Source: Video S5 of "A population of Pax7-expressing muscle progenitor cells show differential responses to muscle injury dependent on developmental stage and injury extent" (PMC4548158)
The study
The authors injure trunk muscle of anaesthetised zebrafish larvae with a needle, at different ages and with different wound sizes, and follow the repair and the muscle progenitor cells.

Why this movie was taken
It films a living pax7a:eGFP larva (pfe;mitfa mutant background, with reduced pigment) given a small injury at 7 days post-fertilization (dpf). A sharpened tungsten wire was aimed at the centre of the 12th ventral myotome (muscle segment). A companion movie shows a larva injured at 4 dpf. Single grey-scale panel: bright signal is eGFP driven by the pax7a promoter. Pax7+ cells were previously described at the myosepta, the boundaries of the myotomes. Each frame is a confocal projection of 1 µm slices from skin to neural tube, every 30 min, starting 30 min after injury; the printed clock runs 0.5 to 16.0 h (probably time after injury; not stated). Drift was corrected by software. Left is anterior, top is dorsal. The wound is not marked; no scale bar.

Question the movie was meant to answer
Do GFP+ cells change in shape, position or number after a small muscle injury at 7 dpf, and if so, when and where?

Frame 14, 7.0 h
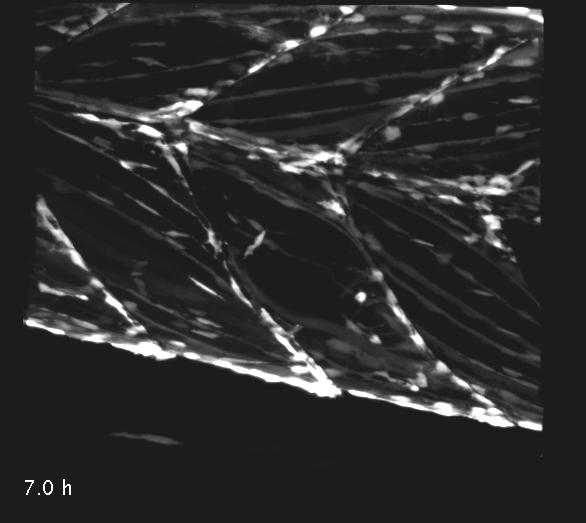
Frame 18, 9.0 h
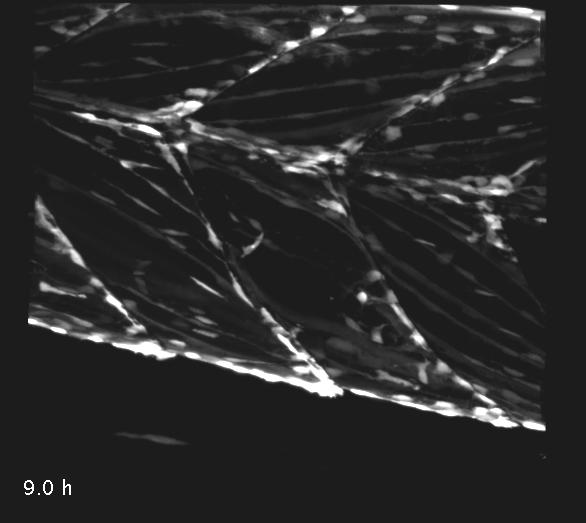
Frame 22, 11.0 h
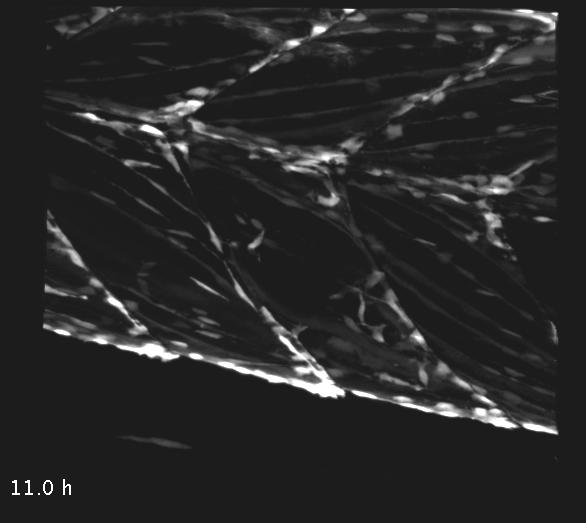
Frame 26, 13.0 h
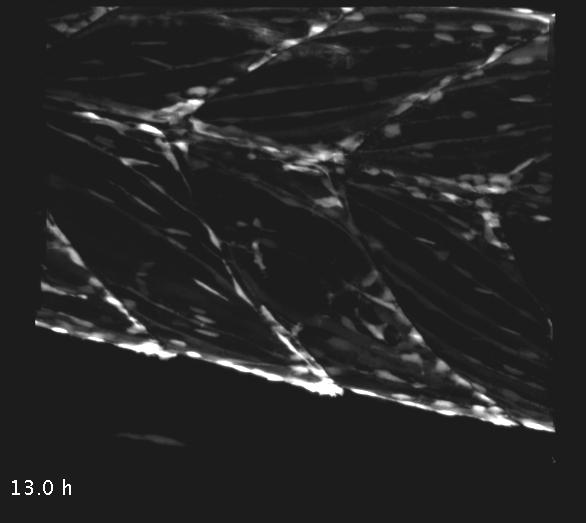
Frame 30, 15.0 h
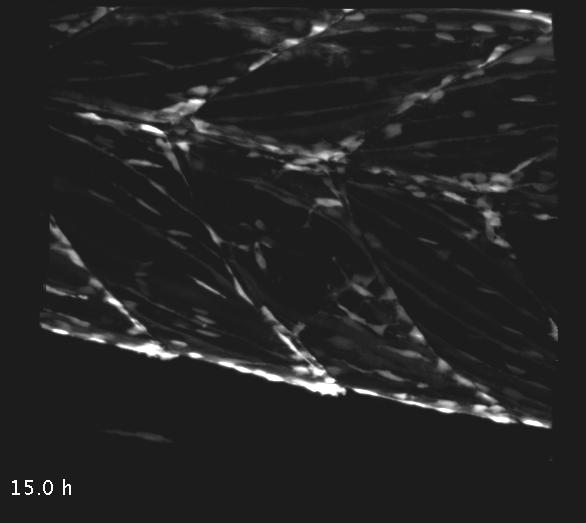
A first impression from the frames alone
GFP+ cells mould thin sheets around rounded unlabelled objects, closing almost into a ring at 11.5-12 h. Seen: a small cell becomes a crescent beside a dark round space. By 11.5-12.0 h the relocated compact cell and the crescent cell nearly encircle a second dark space. A further dark, thinly rimmed space sits against the septum into the last frames and looks speckled inside at about 15.5 h. The shapes recur over hours and are not evident in neighbouring segments. Inference: progenitors may be wrapping phagocytes, retracted fibre stumps or fluid spaces. Speckles inside a dark body could be swallowed GFP debris or projection noise. Direct, lasting contact between progenitors and such bodies would suggest a niche or clearance role.

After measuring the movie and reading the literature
Muscle repair cells curve around dark wound gaps
In one film of a wounded zebrafish larva, muscle repair cells bend beside dark gaps and briefly outline one of three as a ring, but the film cannot show whether the gaps hold other cells, dying muscle or nothing.

The tests that would decide this claim cannot be run: the film is one colour and flattened, so neither the depth nor the contents of the dark spaces are known. The test for wound specificity was run and was inconclusive.

After a small muscle wound in one 7 dpf larva, pax7a:eGFP cells along the posterior septum change shape. The first reader saw them mould around rounded dark objects and nearly close a ring. The shapes are real in projection, but the spaces differ.

The smaller space, A, is about 10-15 um wide. By eye, one compact cell shows it a concave face from about 7.5-8 h to 13 h. Wall coverage does not follow the crescent neatly: it was 0.86 before the crescent formed, fell to 0.31-0.50 at 9-10 h, and was 0.89-0.97 at 11-13 h. From 14 h, specks appear in A. They exceed the texture of a nearby fibre patch, but equally strong texture was there at 5.5 h, and their frame-to-frame correlation had no null test. Whether they lie inside the space is unknown.

The larger space, B, forms the ring. It is fully outlined in one frame of 23 (12 h), and nearly so in four more. Most of its border existed at 5 h; the last gap closes when a compact cell elongates and meets the crescent cell. Half an hour later coverage is 0.83, and the space becomes a slot between elongated cells. Its interior stays near the display floor. This looks like a pocket of the wound rather than a wrapped body. A dim bar beside it, perhaps a fibre remnant, fades unevenly relative to a neighbouring fibre.

In the one other injured movie, crescents and at least two small dark inclusions appear. No lasting ring was seen in the uninjured frames viewed, but these were a sample. A detector able to find A, B and C gave more hits in both wounded segments (5.2 and 7.7 per 100,000 px) than in neighbours or uninjured movies (0.3-3.7), an excess too modest to prove specificity.

The source paper arrows the elongating cell in Fig. 5B and describes processes from 7 h and elongation from about 10 h; I found no rings or dark bodies in the passages read. Later work on this line describes the same rounding, protrusion and migration. Leukocytes are known in such wounds, and macrophage contact with muscle stem cells is already discussed.

Ordinary migration along wound gaps is likeliest. One cell beside one space, A, remains a candidate for contact with a phagocyte or dying fibre end; the fms/csf1r mutant background weakens the macrophage version.

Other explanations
1. A is, or contains, a leukocyte or other unlabelled rounded cell with a progenitor beside it; B is a gap (about 15%). For: size 10-15 um, rounded edge, specks late on, phagocytes known in such wounds. Against: no marker; A stays put for hours; specks may lie above or below it; similar texture was present at frame 11; larvae carry the pfe fms/csf1r mutation, expected from general knowledge to reduce or alter macrophages (a check found no direct test). Neutrophils would remain possible.
2. A is a rounded or retracted fibre end (about 10%). For: it lies by the fading bar; specks could be breaking GFP+ remnants. Against: no membrane or actin channel.
3. Projection coincidence: ring parts at different depths, specks outside A (about 15%). Nothing in the files tests this.
4. Drift, splicing or noise as the cause of the main shapes: not supported; noise in the specks is unlikely but had no null test.

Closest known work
Nearest, PMC10508982 (passages opened): same pax7a:egfp line, 7 dpf. GFP+ cells extend processes, leave the septum, round up and migrate, mostly by 15 h; it also cites mouse muscle stem cells moving along 'ghost' fibre matrix. Left as new: only the concave face beside one dark space (A) and one brief ring (B), in one larva; neither was described in the passages read.
PMC4920144 (passages opened): larval muscle wounds; leukocytes and putative phagocytes enter within 2 h and leave by 36-60 h; pax7a:GFP cells migrate in from somite borders. Wrapping not described in the passages read.
PMC12608090 (passages opened): pax7a:egfp with fms:mCherry macrophages; macrophage effects on, and prolonged contacts with, muscle stem cells, citing Ratnayake 2021 and Sarde 2025.
Ratnayake et al. 2021 (macrophages as a transient muscle stem cell niche): not opened; known through a check and an interview, PMC8713984 (opened). A niche reading of A would be a case of this.
PMC8699096 (search listing only): efferocytosis in muscle regeneration, defined as done by macrophages.

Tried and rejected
A closed-hole detector missed ring B, its positive control, so its counts were discarded. A strict ray detector found B only at frame 21, so its nulls were discarded; even so it fired in 7 of 29 frames of uninjured Video 1. A looser ray detector did find A, B and C, but gave 5.2 and 7.7 hits per 100,000 px in the two wounded myotomes, 3.3, 3.1 and 1.2 in neighbours, and 3.7, 2.1 and 0.3 in uninjured Videos 1, 2 and 3; in the low-contrast Video 3 its sensitivity was not checked. It counts any enclosed gap, so the excess is not proof of wound specificity. The first 'bar' box was rejected: its high-pass SD near 38 suggests it overlapped a bright cell; a cleaner box was used in a check. No null patch was run for the speck correlation. Curvature of the crescent was not measured.

